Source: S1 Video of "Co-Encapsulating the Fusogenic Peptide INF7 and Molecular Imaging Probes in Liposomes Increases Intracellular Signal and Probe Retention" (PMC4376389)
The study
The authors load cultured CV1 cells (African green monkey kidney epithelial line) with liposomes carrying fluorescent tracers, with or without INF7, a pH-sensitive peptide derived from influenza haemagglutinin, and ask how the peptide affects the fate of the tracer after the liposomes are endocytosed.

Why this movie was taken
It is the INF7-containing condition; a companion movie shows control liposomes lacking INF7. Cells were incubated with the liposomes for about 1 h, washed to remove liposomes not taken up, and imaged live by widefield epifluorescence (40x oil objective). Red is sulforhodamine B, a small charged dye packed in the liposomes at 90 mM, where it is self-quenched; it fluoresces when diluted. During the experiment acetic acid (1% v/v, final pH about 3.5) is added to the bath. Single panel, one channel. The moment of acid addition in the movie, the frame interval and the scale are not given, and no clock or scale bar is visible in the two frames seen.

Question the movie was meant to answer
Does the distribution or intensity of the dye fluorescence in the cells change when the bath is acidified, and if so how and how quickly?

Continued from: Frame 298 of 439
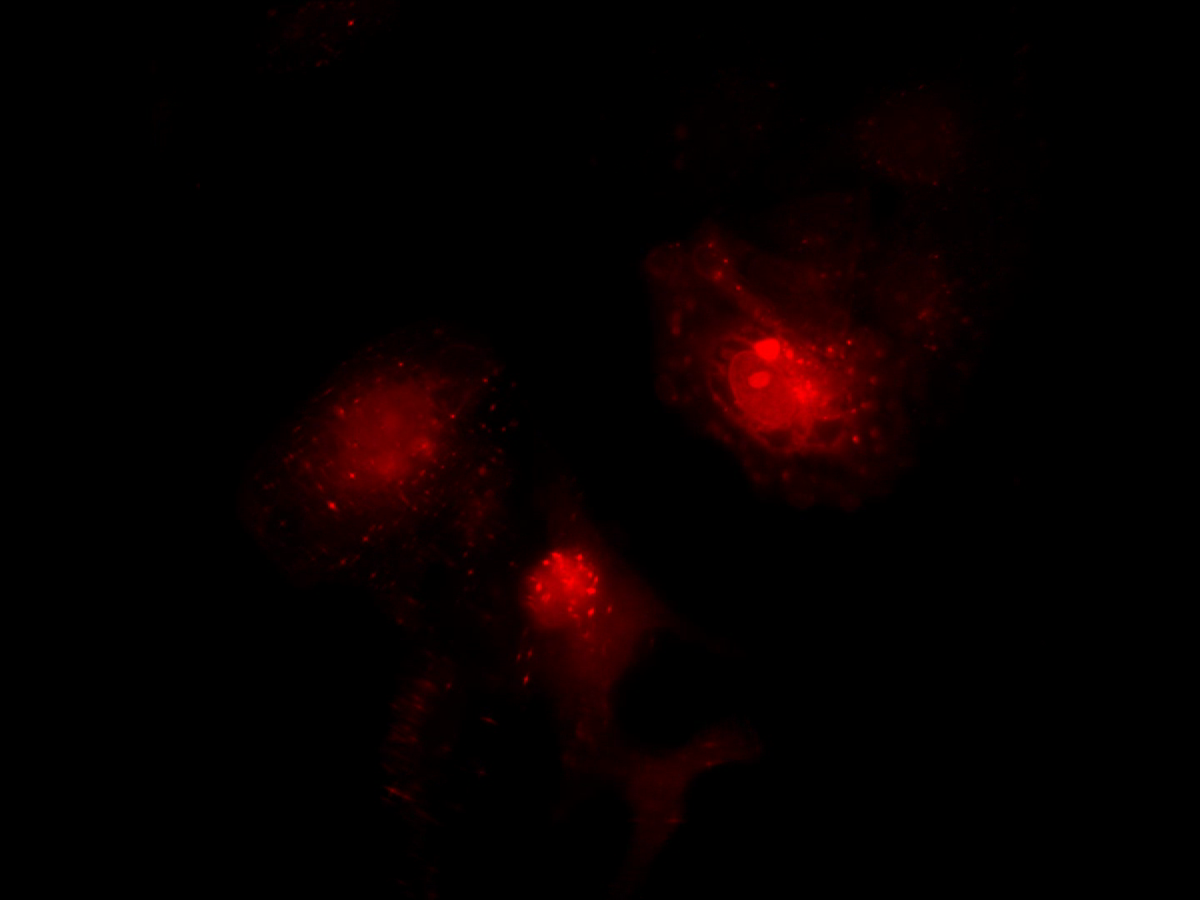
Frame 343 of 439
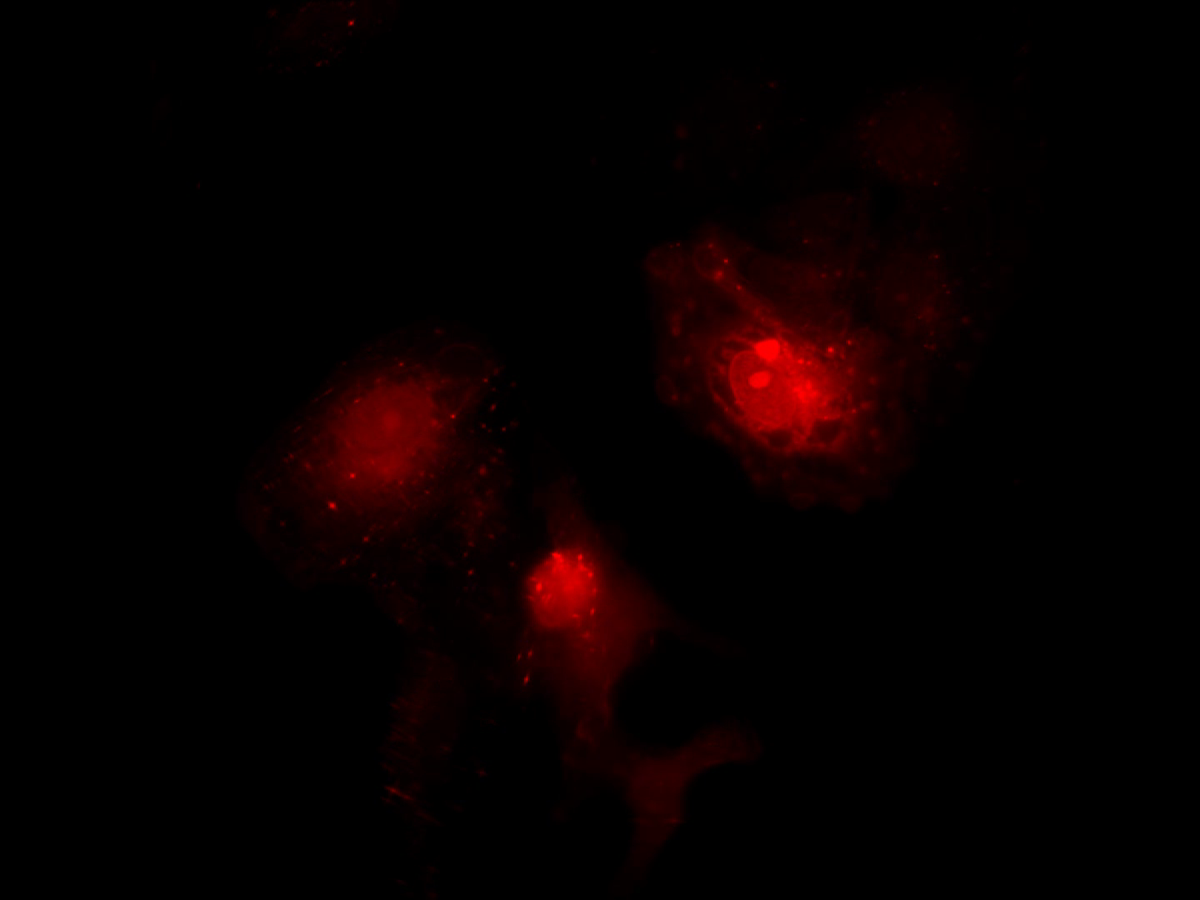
The middle cell, a late holdout, loses several of its clustered endosomes, most of them in the first half of the interval, while others on and beside the same rounded area persist. That area becomes smoother and brighter than the surrounding cytosol; it is probably the nucleus collecting freed dye, though a thick, rounded part of the cell would look similar. Such staggered loss fits each endosome failing on its own schedule.

Overall release is slowing: diffuse signal creeps up by only a few percent across the whole interval. The left cell loses more puncta, and the nucleolus-like spot within its smooth central glow stands out more clearly. The faint cell at lower left begins to show weak, even glow, but most of its puncta remain, so it is the slowest of the visible cells to empty.

The most heavily loaded cell is near a plateau: some outlying puncta go, but its compact perinuclear body persists. Dark rounded spaces near its nucleus stand out more clearly; they may be dye-excluding vacuoles, possibly acid-swollen organelles. Released dye remains within the cell outlines.

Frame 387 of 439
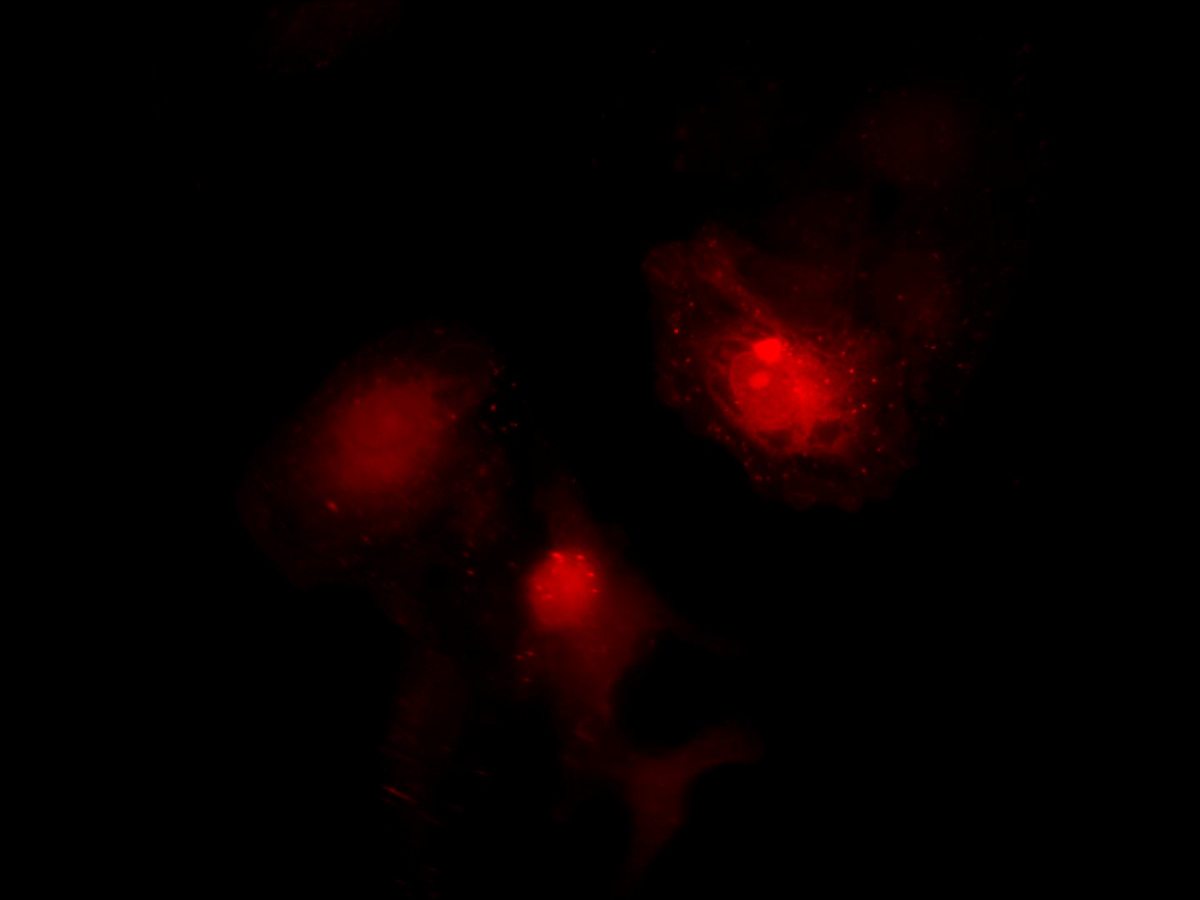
Net dye release has largely levelled off: the diffuse sulforhodamine B in the cytosol and presumed nuclei rises by only a few percent, and none is seen past the cell outlines. The middle cell loses more of its puncta but keeps a small group along the edge of its bright rounded area. The faint cell at lower left keeps thinning out as its even glow strengthens. The compact perinuclear body in the most heavily loaded cell persists.

Much of the other change is a focus shift early in the interval. In the heavily loaded cell, small marginal endosomes sharpen into points while its nuclear rim and perinuclear strands soften. These endosomes evidently still hold dye; acid-induced clumping of dye and protein is a less likely source of the points.

The left cell loses many puncta, but its nucleolus-like spot blurs too, so release and defocus cannot be separated there. Surviving stores may contain too little INF7 to permeabilise their membranes, or may simply be slower.

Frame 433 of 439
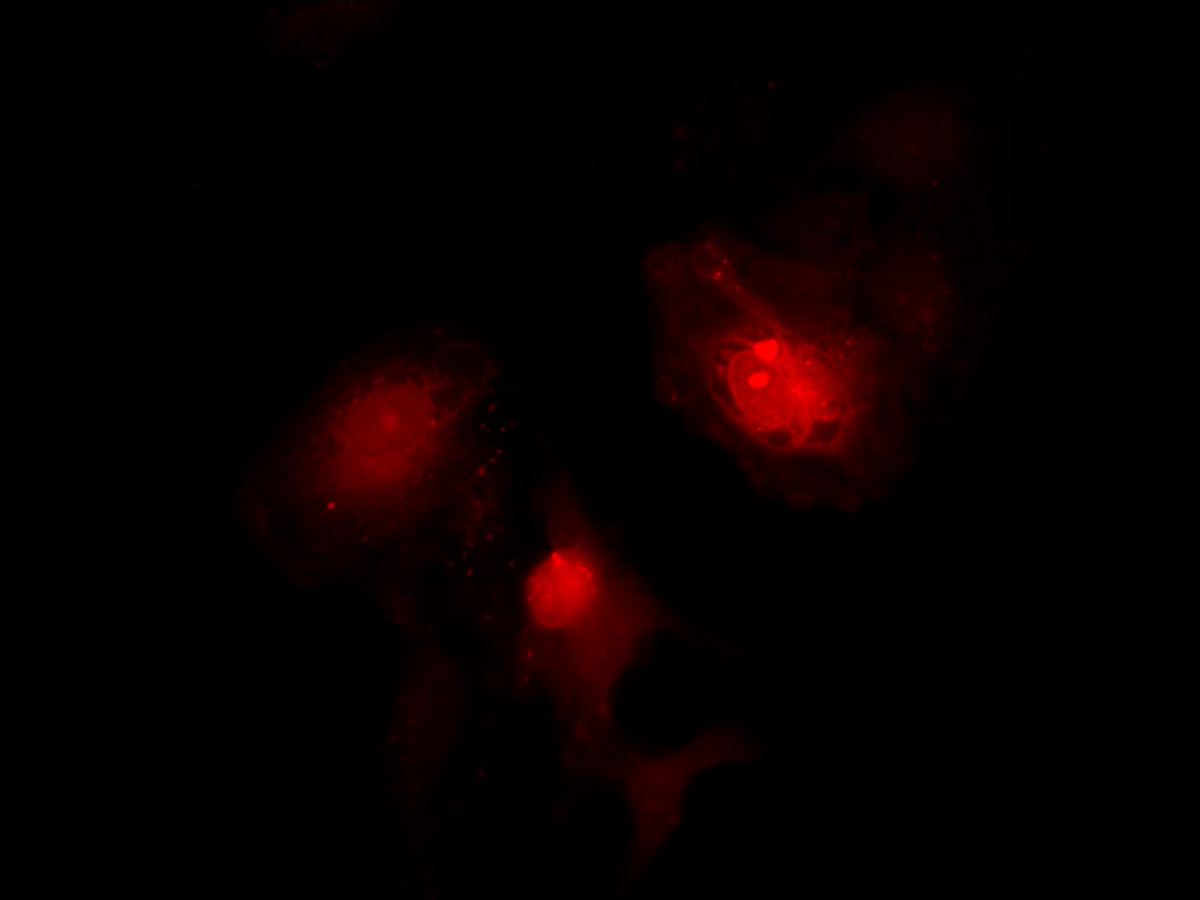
The cells approach a steady end state, with released sulforhodamine B spread through cytosol and nuclei, but a few endosomes are still emptying. In the faint cell at lower left, the brightest remaining body shrinks and vanishes between about frames 409 and 426, leaving weak, even glow. In this cell at least, an endosome failed long after most others. Elsewhere diffuse signal barely changes and stays within the cell outlines.

Focus shifts explain most of the other differences. After a brief further blur, the focal plane moves: marginal puncta in the most heavily loaded cell blur away while its nuclear rim, nucleolus-like oval and dark perinuclear vacuoles sharpen. The left cell now shows a rimmed nucleus with a central nucleolus-like spot, and the middle cell's rounded area gains a defined edge. These features strengthen the nuclear reading in both, and so the case that dye truly reached the cytosol.

The compact perinuclear body, one punctum at the middle cell's nuclear edge and scattered puncta beside the left cell persist, so release is extensive but incomplete. The sequence fits acid-triggered INF7 permeabilisation. In the INF7-free companion movie, the same acid leaves the dye in puncta for as long, which argues against acid damage alone.

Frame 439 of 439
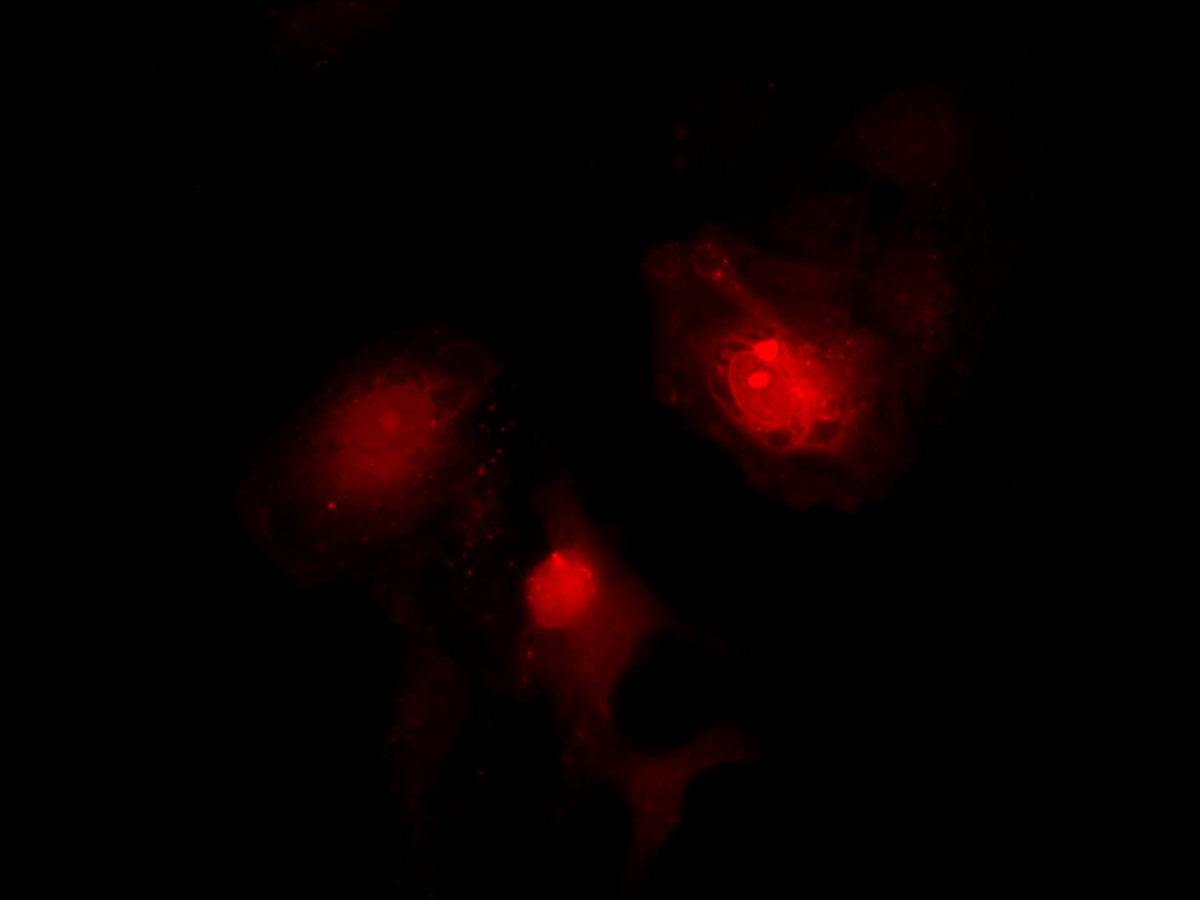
The cells do not change visibly over these last frames: sulforhodamine B stays spread through their cytosol and nuclei, and the surviving stores, including the compact perinuclear body and the puncta between the left and middle cells, keep their brightness and positions. Only one or two fresh images fall in this interval, so it cannot show that release has stopped, nor measure bleaching or leakage. What it shows is that nothing rapid is under way.

Across the movie, INF7-loaded endosomes moved about and held most of their visible dye before the acid card. Afterwards they nearly stopped moving, and then emptied one by one, with a lag and on different schedules in different cells. That pattern suggests that each endosome fails when acid and membrane-bound INF7 together cross a local threshold, which the remaining stores never reached or have yet to reach. The INF7-free companion shows the arrest without the emptying, so the two responses separate: acid alone stops the endosomes, while release needs the peptide under these conditions. The lasting stillness fits cells stalled, fixed or killed by strong acid, so this end state need not reflect living physiology.

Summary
CV1 cells took up INF7 liposomes by endocytosis and held sulforhodamine B in many separate endosomes, crowded near the cell centre. One picture is held from frame 92 to about 136; fresh images to 172 show endosomes moving and keeping their dye. The "Acidify" card fills frames 173 to 193. By 194 the cells were back with most puncta intact and slightly brighter, and the endosomes nearly stopped moving. At about 217 one large body vanished from the most heavily loaded cell as diffuse glow spread. Endosomes then emptied piecemeal: the lower slender cell was almost evenly lit by 280 to 298, the middle cell lost its cluster gradually through 387, and the faint lower-left cell lost its brightest body only at about 409 to 426. Dye filled the cytosol and presumed nuclei through 439, with a few stores surviving. Acetic acid probably crossed the membranes and drove INF7 into its membrane-disrupting form, known from other work. Each endosome seems to have failed at its own threshold.

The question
Yes: after acidification the dye moves from puncta into the cytosol and presumed nuclei, and fluorescence rises. Frames 137 to 172 give the baseline, 194 to 216 the lag, 217 to 253 the onset and fastest change, 298 and 343 the slowing, and 387 to 439 the plateau. Displayed field signal rises by about 65% over the pre-acid level, a rough figure because the brightest bodies are saturated early on; the smooth, diffuse share goes from about 0.6 to 0.9. The gain fits dequenching. Release begins about 24 frames after the cells reappear; half of the rise since they reappeared is reached by about frame 239 and 90% by about 325. Real time is unknown. In the INF7-free companion, the same acid gives only about a 10% gain and the puncta stay, so the large redistribution needs INF7 under these conditions. This is one field of cells in each movie.

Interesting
1. Endosomes stop moving after acid (137 to 172 against 194 onward), both with and without INF7. The arrest is fairly certain because the control barely changes over more than fifty images; its cause is not. Acid may disable motors, deplete ATP or fix the cell. Test with a known imaging interval, a cytosolic pH sensor, microtubule imaging and acid washout.

2. Freed dye concentrates in presumed nuclei and a nucleolus-like oval (253, 343, 439). It may bind basic proteins, or the nucleus may simply be thicker. Location is fairly certain, binding is not. Test with a nucleolar marker, confocal sectioning, photobleaching recovery, and a neutral tracer.

3. Some stores outlast the rest: the compact perinuclear body and puncta between the left and middle cells (439). They may lack INF7, have sturdier membranes, or hold aggregated dye; the puncta could even be liposomes stuck outside cells. Persistence is certain, cause unknown. The late loss in the lower-left cell shows that some are only slow. Test with labelled INF7, LAMP1, a plasma-membrane marker, longer imaging, and detergent at the end.

